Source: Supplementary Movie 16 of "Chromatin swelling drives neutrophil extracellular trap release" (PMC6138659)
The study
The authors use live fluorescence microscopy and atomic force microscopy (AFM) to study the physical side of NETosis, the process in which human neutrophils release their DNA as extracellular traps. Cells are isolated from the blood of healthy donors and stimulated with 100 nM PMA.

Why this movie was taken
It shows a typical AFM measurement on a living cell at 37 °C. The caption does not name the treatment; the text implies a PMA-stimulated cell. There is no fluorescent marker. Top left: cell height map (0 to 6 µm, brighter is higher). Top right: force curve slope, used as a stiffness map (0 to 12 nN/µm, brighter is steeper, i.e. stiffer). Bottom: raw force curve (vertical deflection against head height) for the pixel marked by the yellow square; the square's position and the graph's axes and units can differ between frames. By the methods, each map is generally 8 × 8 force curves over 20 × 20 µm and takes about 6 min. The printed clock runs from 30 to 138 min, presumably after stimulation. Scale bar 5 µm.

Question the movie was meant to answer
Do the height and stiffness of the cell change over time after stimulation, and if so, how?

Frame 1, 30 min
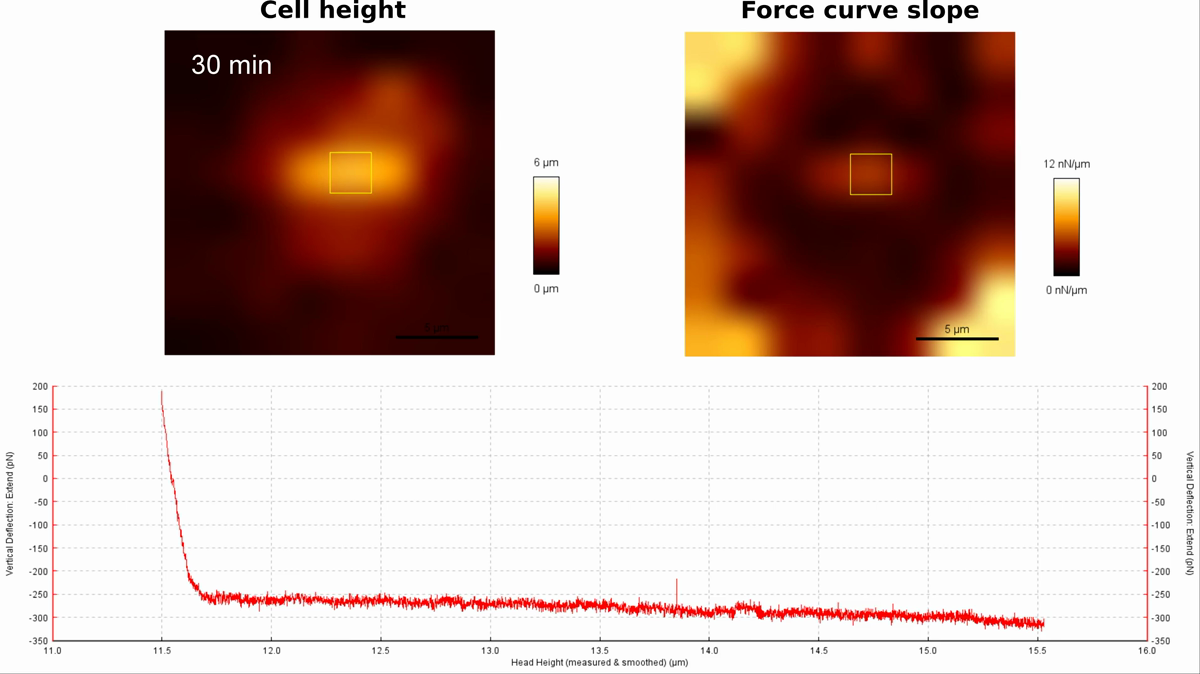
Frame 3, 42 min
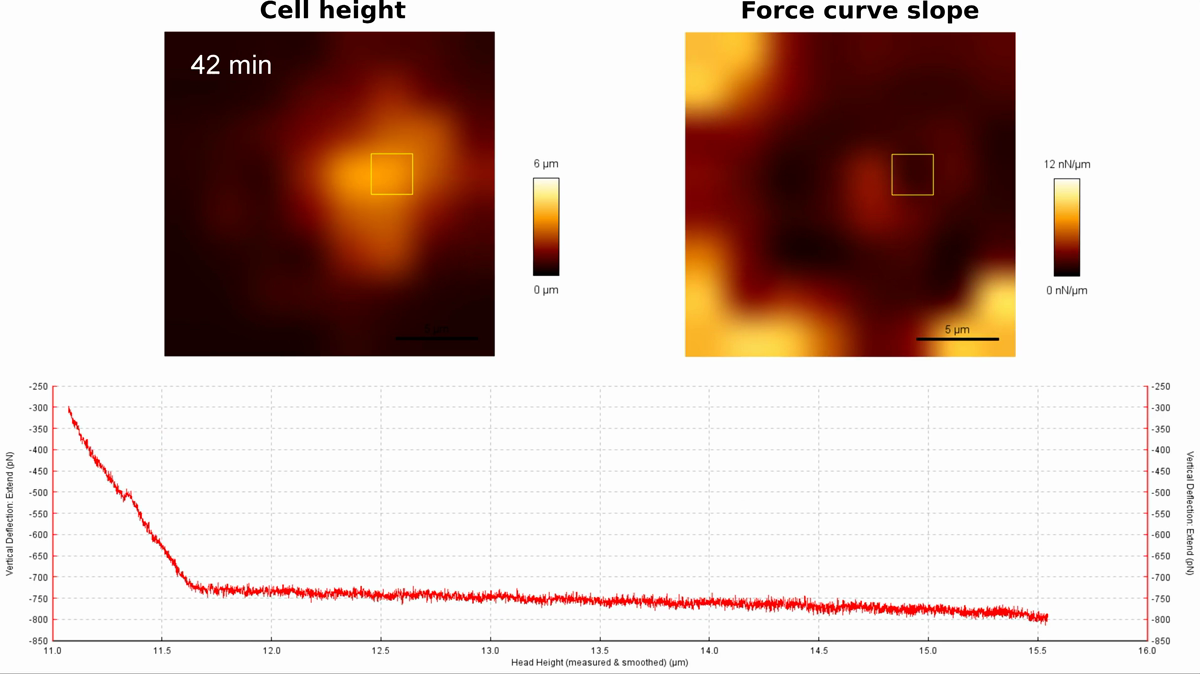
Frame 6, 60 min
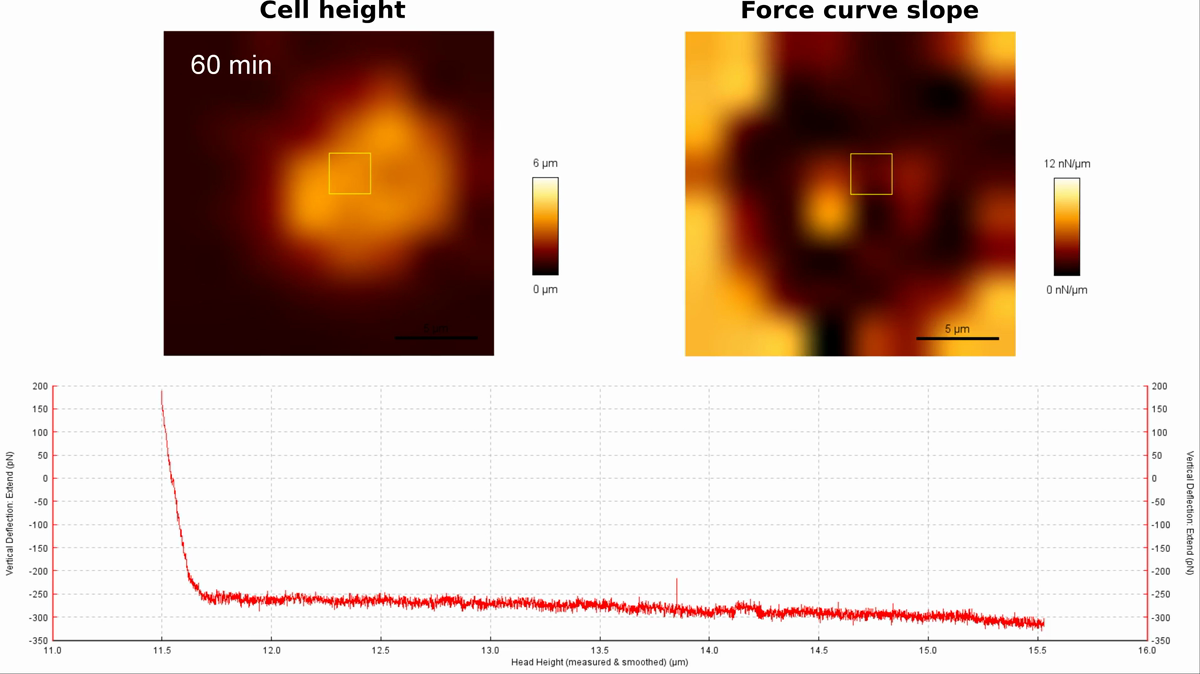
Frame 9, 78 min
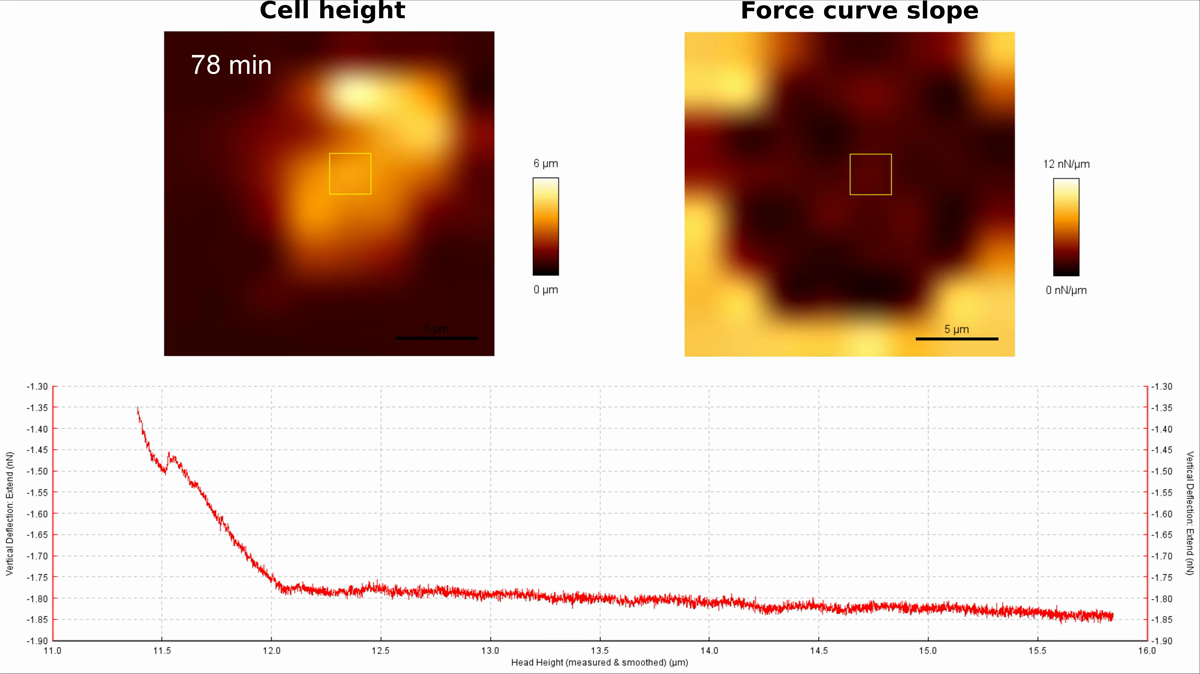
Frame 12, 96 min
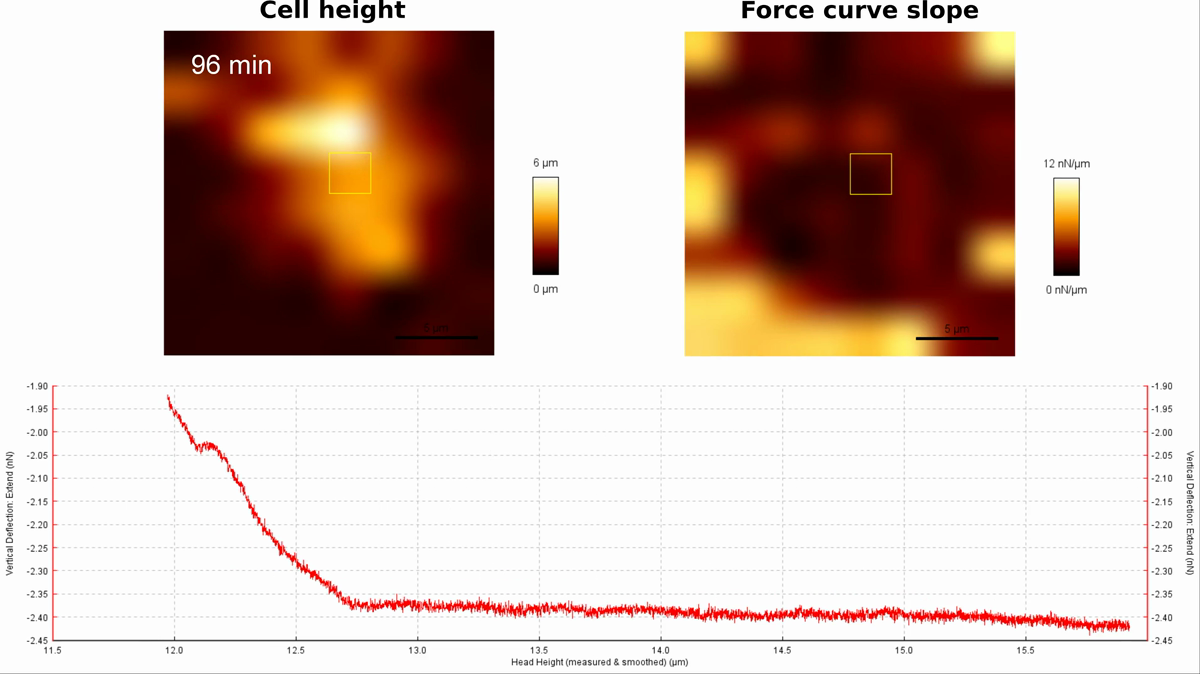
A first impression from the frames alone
Loss of the firm summit precedes the abrupt enlargement by roughly 50 min. The frames show a firm central patch (about 3-5 nN/µm, near 7 at 60 min) that breaks up at 66-72 min and is absent by 78 min. Only weak patches return after that. The body does not enlarge abruptly until 132 min. Other work on NETosis places actin disassembly early, so the cortex may be weakened well before the cell fails. A long soft but coherent phase would mean that softening alone is not enough and a second trigger, such as chromatin pressure or membrane failure, is needed. The cause is inference: this is one cell with no actin or DNA label and no untreated control.

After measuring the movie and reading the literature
Neutrophil's firm centre softens long before swelling
In one probed human neutrophil, presumably PMA-stimulated, the firm spot at the centre weakened between about 72 and 84 minutes, roughly 50 minutes before the cell suddenly spread; the paper already plots this order averaged over cells, with untreated cells staying unchanged.

A neutrophil about to throw out its DNA prepares for an hour or more. This movie maps one such cell by pressing it with a fine tip every six minutes. The first reader saw a firm summit vanish about 50 minutes before the cell abruptly enlarged.

What cannot be tested here comes first. This is one cell, without DNA, actin or membrane label, and no other movie has stiffness data, so neither cause nor repeatability can be checked.

The core of the observation holds. A firm central pixel (above 3 nN/um) is present in 8 of 8 maps at 30-72 min and in 2 of 9 at 78-126. The centre averages 2.7, then 2.5, then 1.7 nN/um, with a change-point at 72 min, permutation p=0.0005. The drop survives correction for local height, and raw curves agree, though noisily. The lateral jump comes at 132 min.

Several measurements go against the stronger wording. The patch is still present at 66-72 min, and returns briefly at 84 and 102. Only 1 of 16 core pixels softens on its own, the cell-wide mean does not change, and 7 of 9 late maps keep a firm pixel somewhere on the cell, so movement of a firm structure is not excluded. The cell's highest point already rises from 4 um to the 6 um display ceiling between 60 and 78 min, so it is not static until 132. At 138 min the tip finds no hard substrate, so rupture, fouling and detachment cannot be separated. The raw curve shown at 60 min repeats the 30 min curve.

The paper already holds the finding. Its modulus is computed from the middle pixel and four neighbours, the summit. Fig. 5 shows it falling from about 56 min and flat by 92, before the mean rupture line at 116, while unstimulated cells stay level; that answers the reader's main refutation test. Fig. 4 gives the intact delay before rupture in 112 cells and the pressure that ends it in 14, which is the proposed 'second trigger'. Thiam and colleagues report actin loss as the first event.

The cause in this cell stays open. Cortex loss is supported by the paper's tether and actin data. A softening nucleus would suit a 1-3 pixel spot, but unstimulated cells with intact nuclei are softer than early PMA cells. What is left as new is one unreplicated spatial pattern and a repeated graph: an ordinary example of a published result.

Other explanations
1. Nucleus rather than cortex (about 15-20%). For: 1-3 pixels only; timing between the paper's mean t1=56 and t2=82 min. Against: tether tension falls too; unstimulated cells with intact nuclei are softer (0.7 kPa) than early PMA cells; persistent off-centre firm pixels.
2. Movement or re-positioning of a firm structure relative to the 2.5 um grid, not loss (about 15%). For: 7/9 late maps still have a pixel above 3 somewhere on the cell; position-free test weak. Against: many of those pixels are near the margin or on the new protrusion; top-3 trend still falls.
3. Height and contact geometry (10%). For: maximum height rises as the centre softens. Against: late drop survives a height term, -1.00+-0.15, and centre slope does not track height (rho -0.21, p=0.43). Slope angle of the surface was not tested.
4. Noise (about 5%). Against: permutation p=0.0005; raw curves agree.
5. Separate issue: the 132-138 min map change is tip fouling or detachment instead of rupture (about 20%). For: no substrate slope at 138 min; peak force above baseline falls from about 390-560 to about 310 pN. Against: the bottom row at 132 min still reads 8-11 nN/um, and 132 min is within the paper's AFM rupture times (about 105-149 min).

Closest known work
PMC6138659 (source, opened): the nearest. Same measurement, same order, with unstimulated controls, and pressure as the rupture trigger; averaged over cells instead of mapped in one. Left as new: only an unreplicated single-cell spatial pattern and a repeated graph. PMC7502743 (Thiam et al. reply, opened): actin disassembly precedes the other NETosis events in thousands of single cells; no stiffness. Their 2020 paper PMC7132277 could not be opened. PMC10486724 (passages only): AFM morphology of NETosis; no stiffness passage returned. PMC6781793 (abstract opening only): substrate elasticity, not cell stiffness.

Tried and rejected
Pyramidal Hertz fits to digitised curves: rejected, because the identical curve at 30 and 60 min gave 6.8 and 0.5 kPa; replaced by slopes with gridline pixels removed, 3.13 for both. Fixed-threshold whole-graph difference missed the repeated curve; trace overlap caught it. Softening of the whole cell: no fall, p=0.78; core median: no fall, p=0.11. Loss of firm pixels anywhere on the cell: weak, p=0.09. Pixelwise softening beyond one central pixel: not found in the core. Stiffness in other movies: no AFM data. Literature on nuclear mechanics in NETosis: nothing closer found.

